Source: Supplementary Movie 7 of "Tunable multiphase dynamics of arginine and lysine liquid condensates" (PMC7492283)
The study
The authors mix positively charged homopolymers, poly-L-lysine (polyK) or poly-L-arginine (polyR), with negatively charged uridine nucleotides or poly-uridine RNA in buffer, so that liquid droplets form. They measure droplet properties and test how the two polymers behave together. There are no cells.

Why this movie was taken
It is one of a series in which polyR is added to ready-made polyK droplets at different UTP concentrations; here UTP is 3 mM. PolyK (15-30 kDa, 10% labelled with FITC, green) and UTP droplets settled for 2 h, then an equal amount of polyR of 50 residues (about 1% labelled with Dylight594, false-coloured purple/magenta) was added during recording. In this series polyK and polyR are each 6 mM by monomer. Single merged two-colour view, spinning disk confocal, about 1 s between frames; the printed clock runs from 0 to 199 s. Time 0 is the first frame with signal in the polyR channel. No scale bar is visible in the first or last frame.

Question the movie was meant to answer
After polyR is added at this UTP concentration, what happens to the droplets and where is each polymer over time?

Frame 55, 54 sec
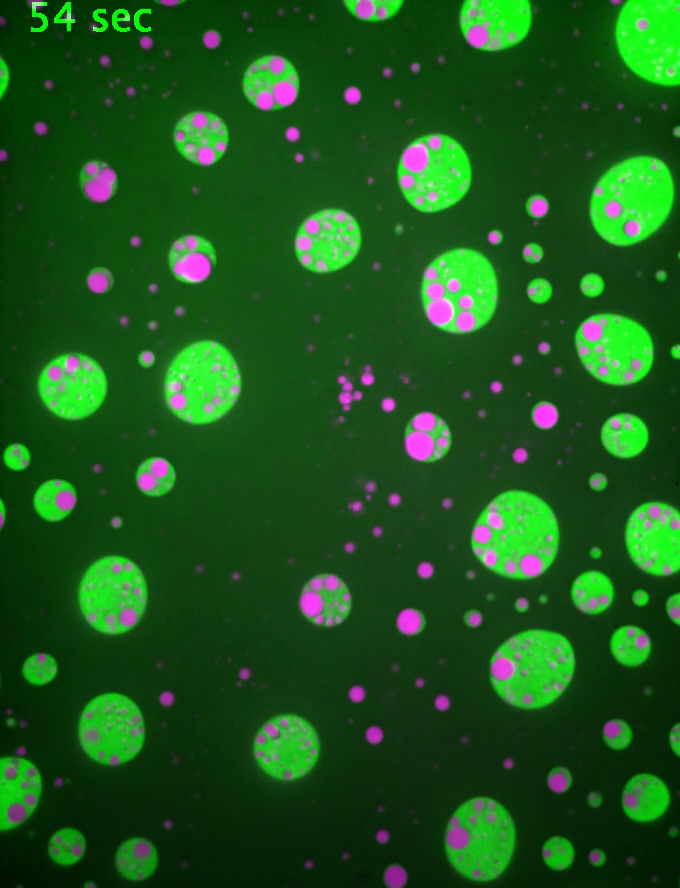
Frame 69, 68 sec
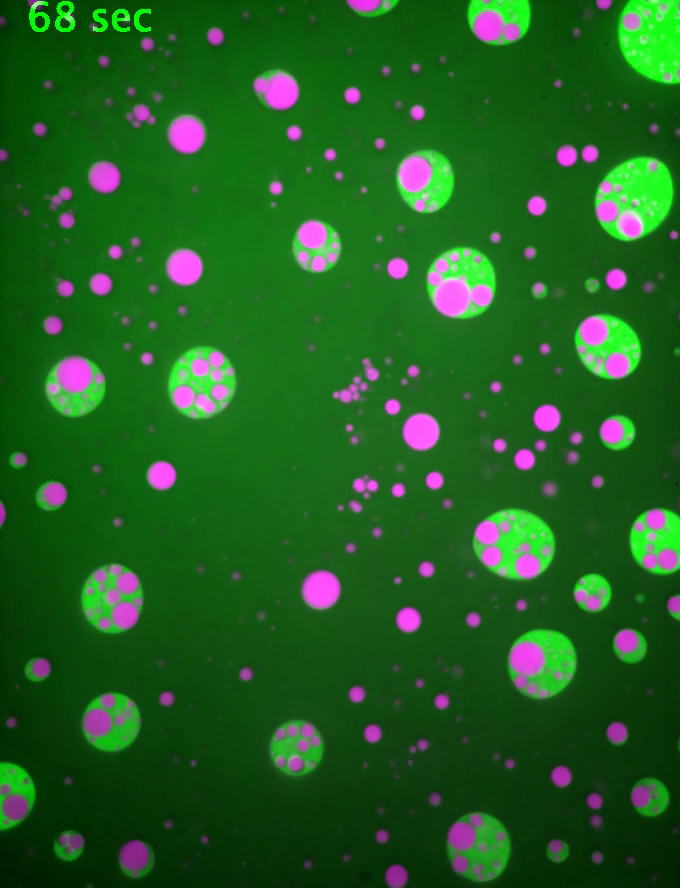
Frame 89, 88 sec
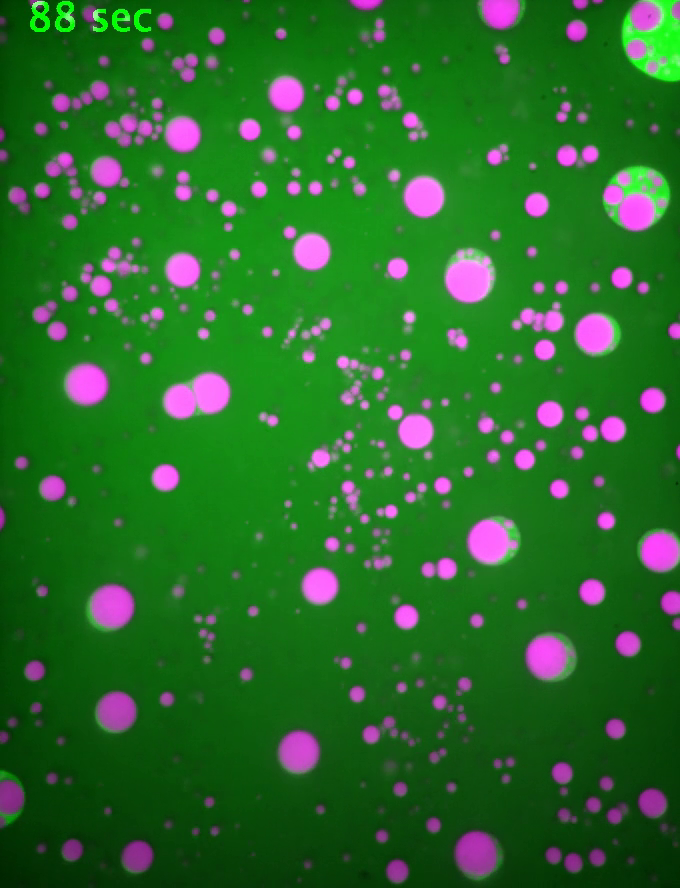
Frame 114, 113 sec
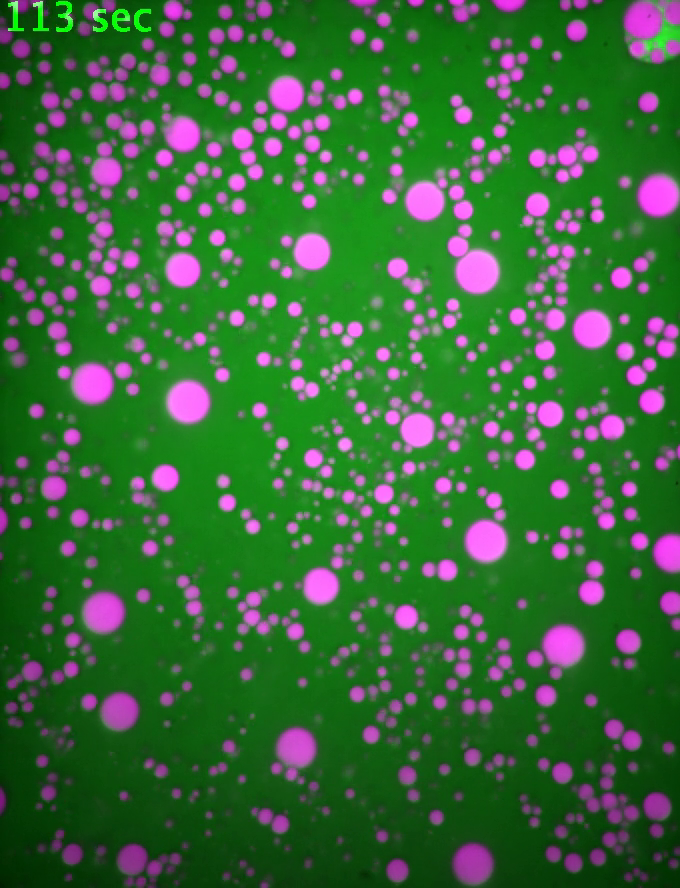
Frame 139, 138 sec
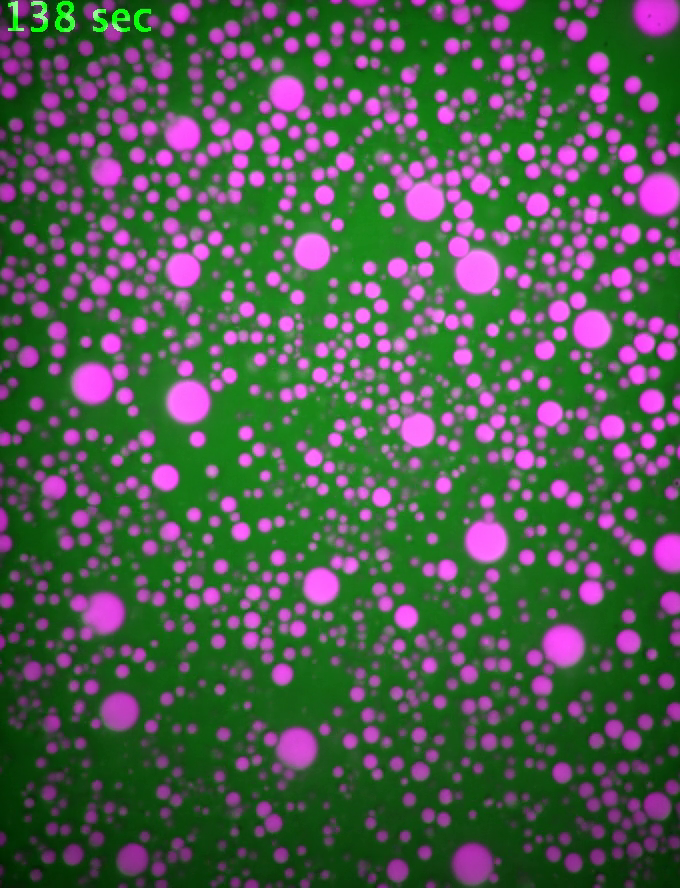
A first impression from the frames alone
PolyR droplets fuse readily inside polyK but mostly do not fuse in buffer. Inside hosts, several polyR domains become one within seconds. Outside, small droplets jostle and touch for tens of seconds, mostly keeping their size, and a medium droplet stays beside a large sphere from about 113 s to the end. The small ones move, so firm pinning is not a full explanation. Inference: the outer medium sets a barrier (surface charge, a released-polyK coat or a slowly draining film), whereas in polyK the interfacial charge is screened or confinement presses domains together. Height gaps remain an alternative.

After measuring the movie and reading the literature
Touching arginine droplets merge inside lysine hosts, rarely outside
In this movie, arginine-polymer droplets that come together inside a lysine-polymer droplet merge within about ten seconds on average, whereas similar droplets lying almost in contact in the buffer rarely merge; the cause was not tested.

No test of mechanism is possible here: there is no z-stack, salt series, zeta potential or force measurement. What can be tested is how often droplets that seem to touch go on to merge.

When arginine polymer enters ready-made lysine-polymer droplets, it condenses both inside them and in the buffer. In Movie 7, pairs inside hosts gave 11 fusions in 104 contact-seconds; free pairs gave none in 550 at frames 97-130 and six raw, about two convincing, in 2872 later. The contrast holds, about 50-100 fold, when the contact limit is tightened to overlapping outlines (7 in 50 inside, 1 in 364 outside), and in-focus free pairs of matched size gave none in 754 contact-seconds. The named medium droplet stays within about one pixel of the distance expected for touching spheres from frame 114 to 190, and is still there at 199.

Several measurements cut against a strong reading. Free gaps show no sharp peak at contact, so many are near-contacts. Some inside pairs were pressed together for several seconds before merging. Movie 8 repeats the contrast only weakly: 5 in 146 inside, 4 raw in 655 outside, shrinking to 2 in 83 and 3 in 219 at the tightest limit. Movie 6 gives no usable contrast, and some free pairs there do fuse.

Movie 3 bears on the suggestion that released lysine polymer coats and blocks the droplets. Touching arginine pairs did not fuse before the polymer arrived; five fused within five seconds as it did, and none was detected later to frame 171. A blocking coat is thus not needed. But Movie 4 shows no burst, so help from lysine polymer is a one-movie hint, and disturbance by the addition is not excluded. Slow film drainage alone is unlikely, because the lysine phase is more viscous than buffer. Squeezing by the host, with or without a surface barrier outside, remains the inferred cause.

The source paper already says that arginine fusions increase in multiphase droplets, by forced proximity. Its Fig. 4g times only the fusion itself. Supplementary Fig. 5 shows fields still crowded with small arginine droplets 24 h after addition at 3 mM, while the premixed sample is coarse at 1 h; this fits slow outside merging. That surfaces govern condensate stability is an established idea (PMC11053090). What is added is a rate per apparent contact and the Movie 3 burst: a modest new case of a known kind.

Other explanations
1. Confinement alone, the paper's account for dual-phase droplets, with no special outer barrier: about 30%. For; free droplets feel little force. Against: 5 Movie 3 pairs fused without a host as polyK arrived (a flow disturbance is not excluded).
2. Height gaps or near-contacts as the main cause: about 15%. For: no contact peak in gaps, landings among candidates. Against: 0 fusions in 754 contact-seconds of in-focus size-matched pairs, and the ratio holds for overlapping outlines.
3. Released-polyK coat that blocks fusion: about 5%. For: no fusion detected in Movie 3 after frame 23 while polyK remained. Against: pairs there were already unfused before polyK and 5 fused as it arrived.
4. Slow film drainage alone: unlikely; the more viscous medium gives faster fusion.
5. Solid or aged polyR: those that fuse round up within seconds. Firm pinning: small droplets move about 1-1.5 px per frame and wells are Pluronic-treated.

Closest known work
Nearest opened: PMC7492283 (source): same system, more polyR fusions in multiphase droplets, put down to confinement; no rate per contact and no account of why free droplets stay apart. PMC11053090 (opened at keyword passages): the surface governs condensate stability against coalescence, zeta potential measured; single phase, no inside/outside comparison. It cites Welsh 2022 (Surface electrostatics govern the emulsion stability of biomolecular condensates), not opened, known by title only. Openings only: PMC9372540 (stabilised coacervate droplets in a field), PMC8316449 and PMC11788481 (simulated multi-droplet states; the latter says homopolymer condensates fuse readily). Left as new: the rate per apparent contact inside and outside, and the fusion burst in Movie 3. The search was short (3 queries).

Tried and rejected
Loose detector: 83 free fusions after frame 97, mostly landings from above or segmentation overlap, so both partners had to be tracked beforehand. Free-labelled events before frame 96 include domains in thin host remnants, for example (314,262), and were not used. Movie 6 is saturated and clustered, so its count is unreliable. Inside/outside labels in Movie 3 fail before polyK arrives, so events were pooled. Main-movie detection stops at frame 190, Movie 3 at 171, Movies 2 and 4 at 105. Inside and outside are also compared at different times, so ageing is not separated. Checks gave no usable output.

